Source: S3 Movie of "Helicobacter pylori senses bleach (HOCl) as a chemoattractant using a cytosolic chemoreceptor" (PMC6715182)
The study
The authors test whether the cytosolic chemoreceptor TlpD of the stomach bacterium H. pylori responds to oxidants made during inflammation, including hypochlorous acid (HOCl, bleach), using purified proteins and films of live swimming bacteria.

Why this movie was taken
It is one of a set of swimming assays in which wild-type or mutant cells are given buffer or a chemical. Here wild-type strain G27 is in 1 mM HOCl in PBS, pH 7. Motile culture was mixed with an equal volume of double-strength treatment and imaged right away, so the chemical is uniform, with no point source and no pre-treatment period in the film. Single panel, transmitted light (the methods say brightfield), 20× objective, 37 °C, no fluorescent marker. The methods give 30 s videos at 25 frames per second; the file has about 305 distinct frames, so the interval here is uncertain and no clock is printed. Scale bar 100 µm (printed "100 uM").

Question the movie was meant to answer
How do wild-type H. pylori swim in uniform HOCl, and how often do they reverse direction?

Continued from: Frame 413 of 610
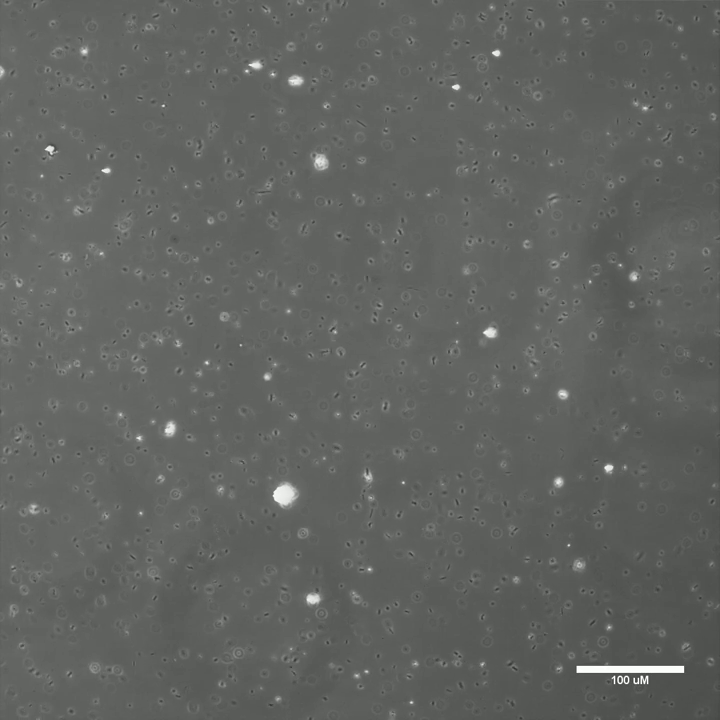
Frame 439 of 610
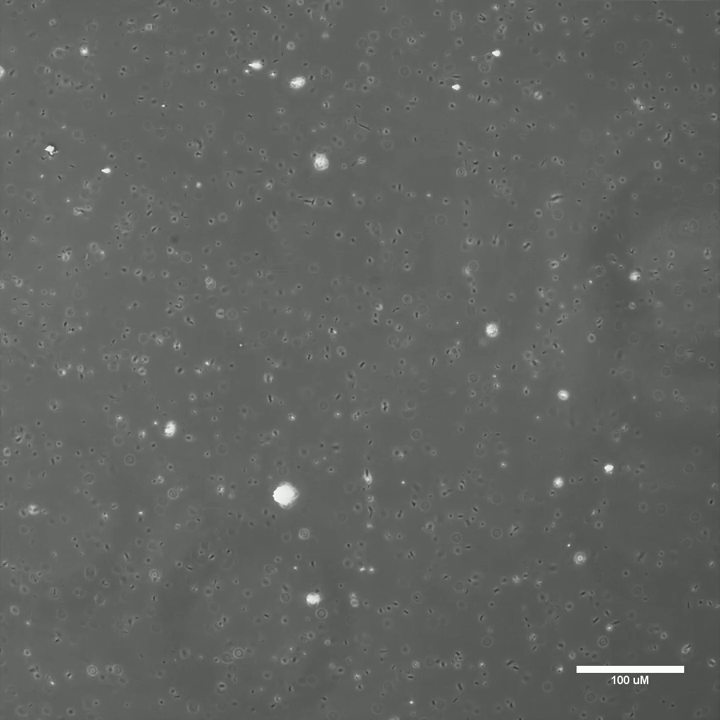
A wild-type cell's motors now switch and then deliver sustained thrust in HOCl. The long dark rod below the round body at upper centre backs left by about 5 µm until frame 419, reverses, then runs about 49 µm right and slightly down by frame 439 in nearly even steps. The backward leg is visible over several samples, so this turn is a real reversal, as expected when CheY-P levels change at the motors. If the film spans 30 s, the run is roughly 50 µm/s and the backing was slower; 25 distinct frames per second would make the run implausibly fast. Elsewhere, *H. pylori* swims more slowly when its flagella pull than when they push [PMC7834020], which could explain the difference, though the cell also touched others while backing. Another long rod nearby stays fixed, so bulk flow did not carry it. At least three other cells turn back in this interval.

The lower-right body rises about 6 µm, almost straight up, which further argues against a steady rightward current.

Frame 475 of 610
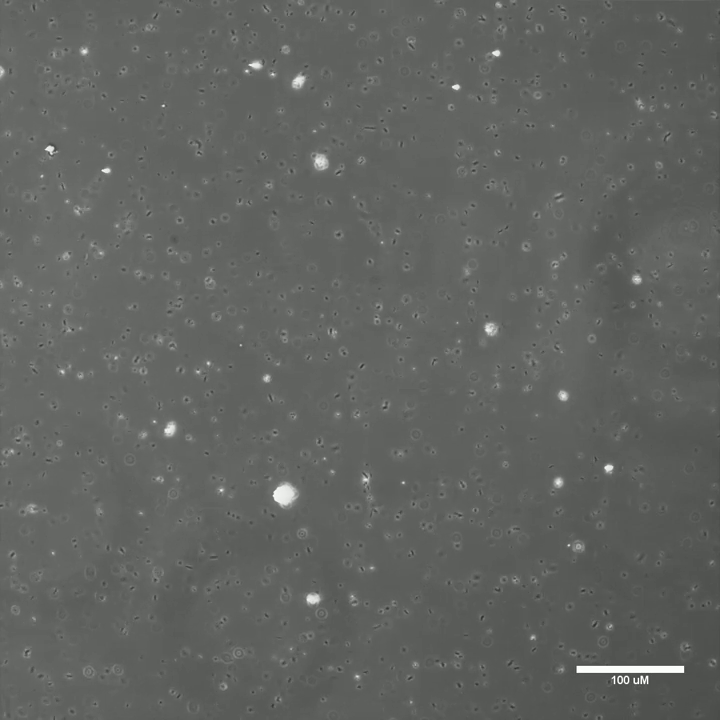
Wild-type cells reverse often in this interval of HOCl exposure, with at least ten turn-backs among about 14 cells followed at a time. One near the bottom runs about 14 µm, turns at frame 451 and retraces its path, and a cell in the upper centre shuttles over roughly 10 µm, turning near frames 455, 463 and 469. Motors that switch this often are still being driven by the chemotaxis pathway, probably through CheY-P.

The small cluster beside the largest body keeps its position, yet the rods in it continue to swing to new angles. Flagellar thrust on tethered cells would do this, although collisions or local shear could also wag them. So some held cells may be stuck rather than immotile.

The lower-right body rises about 11 µm in nearly even steps and becomes more sharply ringed, probably through a height change. Passive cells around it move only about 1 µm, so no shared current carries it; attached swimmers fit better. No new halt or lysis is visible.

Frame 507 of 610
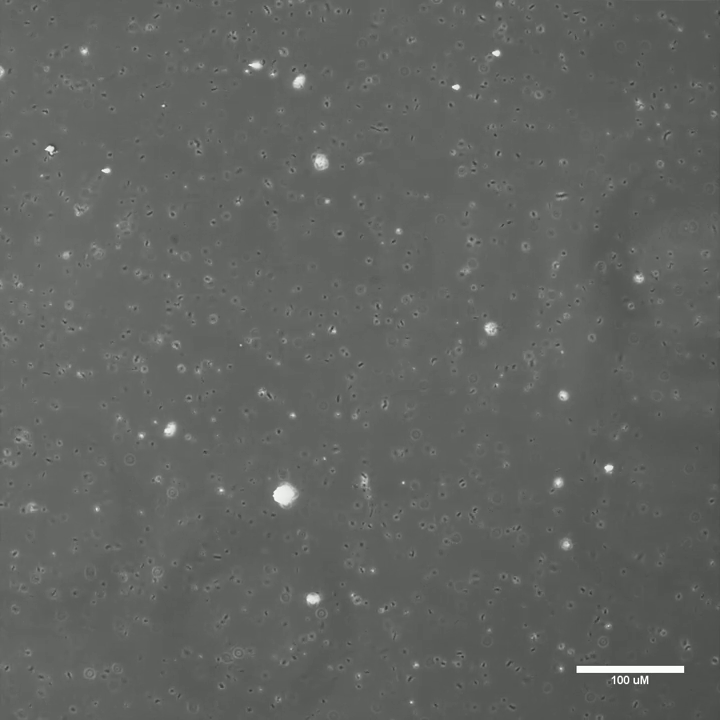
A wild-type cell near the top gives one of the clearest reversals: it swims in for about 25 µm, stops at frame 497 and swims out again for about 30 µm along nearly the same line. At least five other cells turn back, and about 18 can be followed swimming, so HOCl has not removed thrust or switching. The upper-right pair swings from tilted to nearly level while moving about 2 µm right. It has been drifting freely, so this is a loose doublet turning in local flow or by weak thrust, not a cell tethered to glass. Rods in the cluster beside the largest body also keep changing angle.

Above and left of the largest body, a compact bright object moves about 14 µm downward and resolves into a few rods, so it was probably a small cell cluster that changed height or tilt. The lower-right body, which had been rising, instead drifts about 11 µm left onto a stationary speck and loses its rings. Most other bodies stay put, which argues against one current and leaves attached swimmers or uneven flow.

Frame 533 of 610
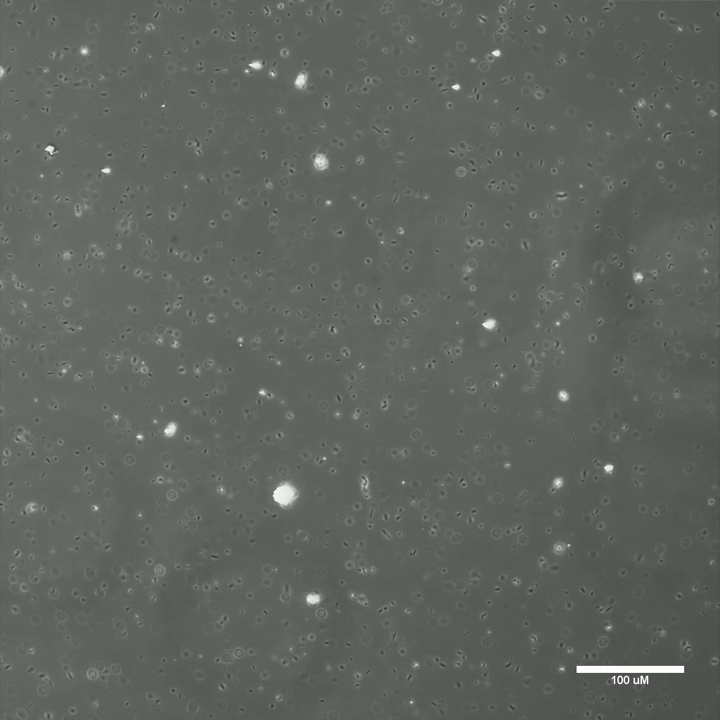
The wild-type population still mixes held cells with a swimming minority, about 22 followed at a time, and at least seven reverse. Just right of the body right of centre, a cell runs about 10 µm, turns at frame 517 and retraces its path. Nothing here points to a new oxidant-driven stop. The cluster beside the largest body stays anchored while its rods shift into a more upright line, as tethered cells with active flagella, or local shear, would do. The upper-right pair stays nearly level and hardly moves. Faint rings return on the expected refresh schedule, so they are not new arrivals.

The lower-right body creeps steadily another 7 to 8 µm left and slightly down, becomes ringed again and leaves behind the speck it had met. That speck is probably on the glass and the body at another height, so the two did not stick together. The body right of centre turns from granular to compact midway while rising about 4 µm, again a reversible tilt rather than breakup. Most others stay put.

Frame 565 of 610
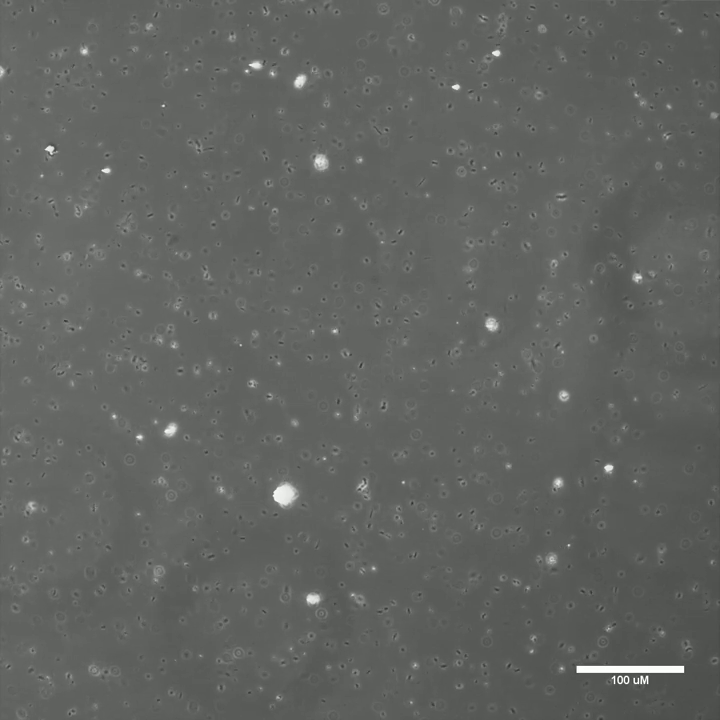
Wild-type cells in the cluster beside the largest body continue to turn about a fixed point in the HOCl: their upright line opens gradually into a splayed, branched group without leaving its place. Tethered cells with working flagella would do this, though local shear could too. Elsewhere about 16 cells at a time swim freely and at least three reverse, including one near the lower left that turns at frame 559 and backs along its path. There is no general halt. The upper-right pair stays nearly level. Faint rings thin again after the refresh, so this is not cell loss.

The lower-right body creeps about 12 µm left and down, fastest late in the interval, and is now about 20 µm from the speck it once met, supporting a pass at different heights. Above and left of the largest body, the small cell cluster moves about 11 µm left and up, becoming dimmer and ringed as it probably leaves focus. Passive cells across the field do not share a leftward drift, so attached swimmers explain these bodies better than a current. The body right of centre turns granular almost in place.

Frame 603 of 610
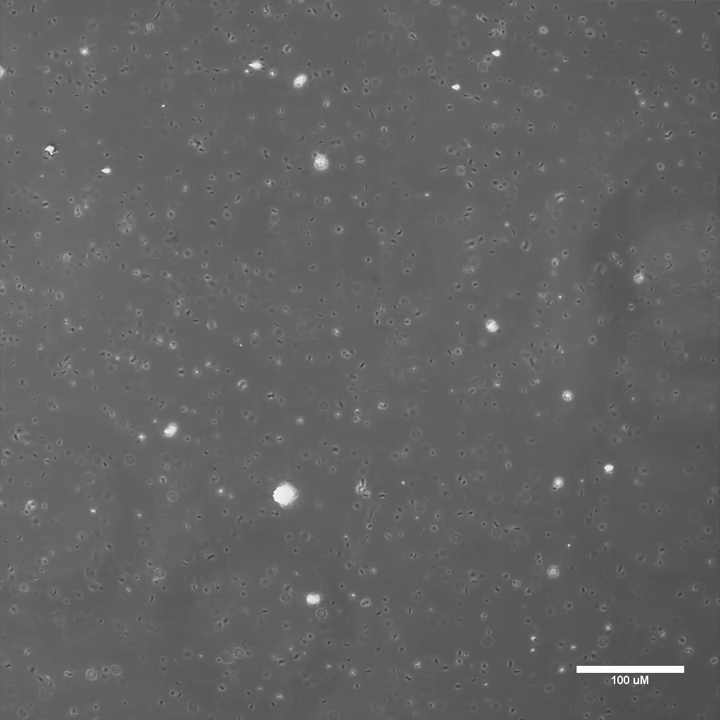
Wild-type cells near the end of the film still swim and reverse in HOCl, with no late general halt or lysis. One in the upper right runs about 14 µm, turns at frame 577 and backs out about 16 µm, and at least two others turn back. Only about eight swimmers at a time can be followed. The count also fell in earlier intervals before each image refresh, so part of this drop is probably lost detail rather than lost motility.

The upper-right pair tilts again after staying level, and the anchored cluster beside the largest body folds from a splayed group into a tighter, curved one. The cluster fits tethered cells turned by their own flagella, though local shear remains possible; the pair has drifted before, so it is probably loose.

The lower-right body abandons its leftward course and sinks about 12 µm in nearly even steps, while the small cell cluster above the largest body moves about 9 µm left, mostly later. Such separate paths fit attached swimmers or uneven flow better than one current.

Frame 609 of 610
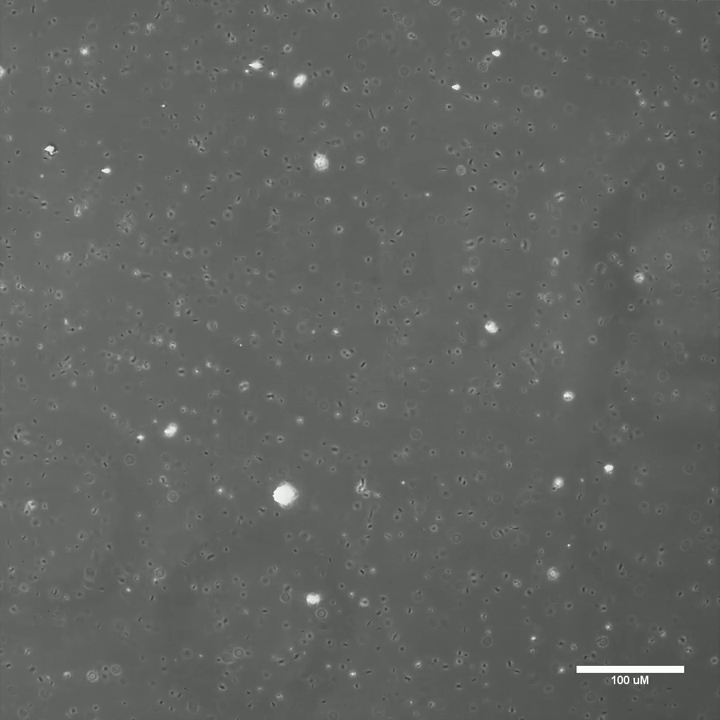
Wild-type cells show no late stop, clumping or lysis in the HOCl in these last few frames, which span only about 0.3 s if the film lasts 30 s. A typical swimmer at about 25 µm/s would cover about 7 µm in that time, too little to show a new reversal. Most rods and rings, including the anchored cluster beside the largest body, are nearly unchanged, as expected for attached or non-motile cells, though faint ones may also be held by the encoding. Just right of that cluster, a dark rod moves about 5 µm toward it and loses contrast, probably a cell swimming and tilting out of focus.

The lower-right body sinks another 1 to 2 µm at its previous pace, several times slower than a swimmer, so it is being carried or pushed against drag.

The film ends with a swimming minority that has reversed throughout. What HOCl did to reversal frequency can be judged only against buffer, and the part played by TlpD only against the mutant.

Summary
*H. pylori* swims with polar flagella driven by ion flow. From other work, chemoreceptors including TlpD set CheA activity, and CheY-P promotes reversals; an attractant such as urea suppresses them [PMC7834020]. In uniform HOCl there is no gradient to follow, so reversal frequency is the signalling readout.

A minority of cells swims throughout: about 20 at a time can be followed, among roughly 600 that hold place or creep. Typical speed is about 25 µm/s, and the fastest tenth exceed about 40 µm/s, if the film lasts 30 s. Many swimmers reverse: one beside the largest body turns twice near frames 72–82, one in the upper centre turns about every half second near frames 195–229, and one backs out about 30 µm after frame 497. The rods of an anchored cluster beside the largest body turn in place from about frame 229, while a pair at upper right drifts out of focus and back. Loose bodies about 10 µm wide creep and turn.

No general halt, lysis or new clumping appears. Faint rings return every 128 frames through video encoding, so their loss is not death.

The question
Wild-type cells swim in straight or gently curved runs broken by reversals. At least 102 reversals were counted over about 477 cell-seconds of followed swimming, or about 0.21 per second on a 30 s clock. This is a minimum, because cells that reverse within a few micrometres or leave focus are missed. Most counted events that were inspected retrace the cell's own path (for example frames 21, 87, 167, 213, 343, 451, 497 and 577).

Counted the same way, the study's buffer film of wild type gives about 0.34 per second, with about 40 swimmers at a time. Both films of the non-chemotactic *cheA* mutant give less than 0.03, so the count does respond to signalling. Reversals in HOCl are therefore about a third fewer than in buffer, the direction expected of an attractant, but this is one film of each. The *tlpD* mutant reverses rarely in both films (about 0.01 in HOCl, 0.03 in buffer), so they cannot by themselves show whether TlpD carries the response. Replicate blinded counts are needed.

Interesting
1. Reversals are rarest early: about 1.5 per 100 cell-frames in the first quarter (18 events), then 2.1 to 3.0, while the buffer film stays steady at 3.2 to 3.7. Cells may adapt, or the oxidant may be used up, since medium and cells probably turn HOCl into milder chloramines. Confidence is low, given few events. Test with longer films, measured residual oxidant and washed cells.

2. The buffer film also holds mostly non-swimming cells, so HOCl need not have stopped them. Yet about twice as many swimmers can be followed there, so some loss of motility in HOCl is possible. Confidence is low, because focus and sample differ. Test by filming one sample before and after treatment.

3. The lower-right body repeatedly changes course, moving up to about 12 µm within one interval between notes, while passive cells around it usually move only 1–2 µm. Attached swimmers may push it, as bacterial baths push particles in other studies. Confidence is moderate, since very local flow also fits. Test with inert beads and a paralysed *motB* mutant in sealed chambers.

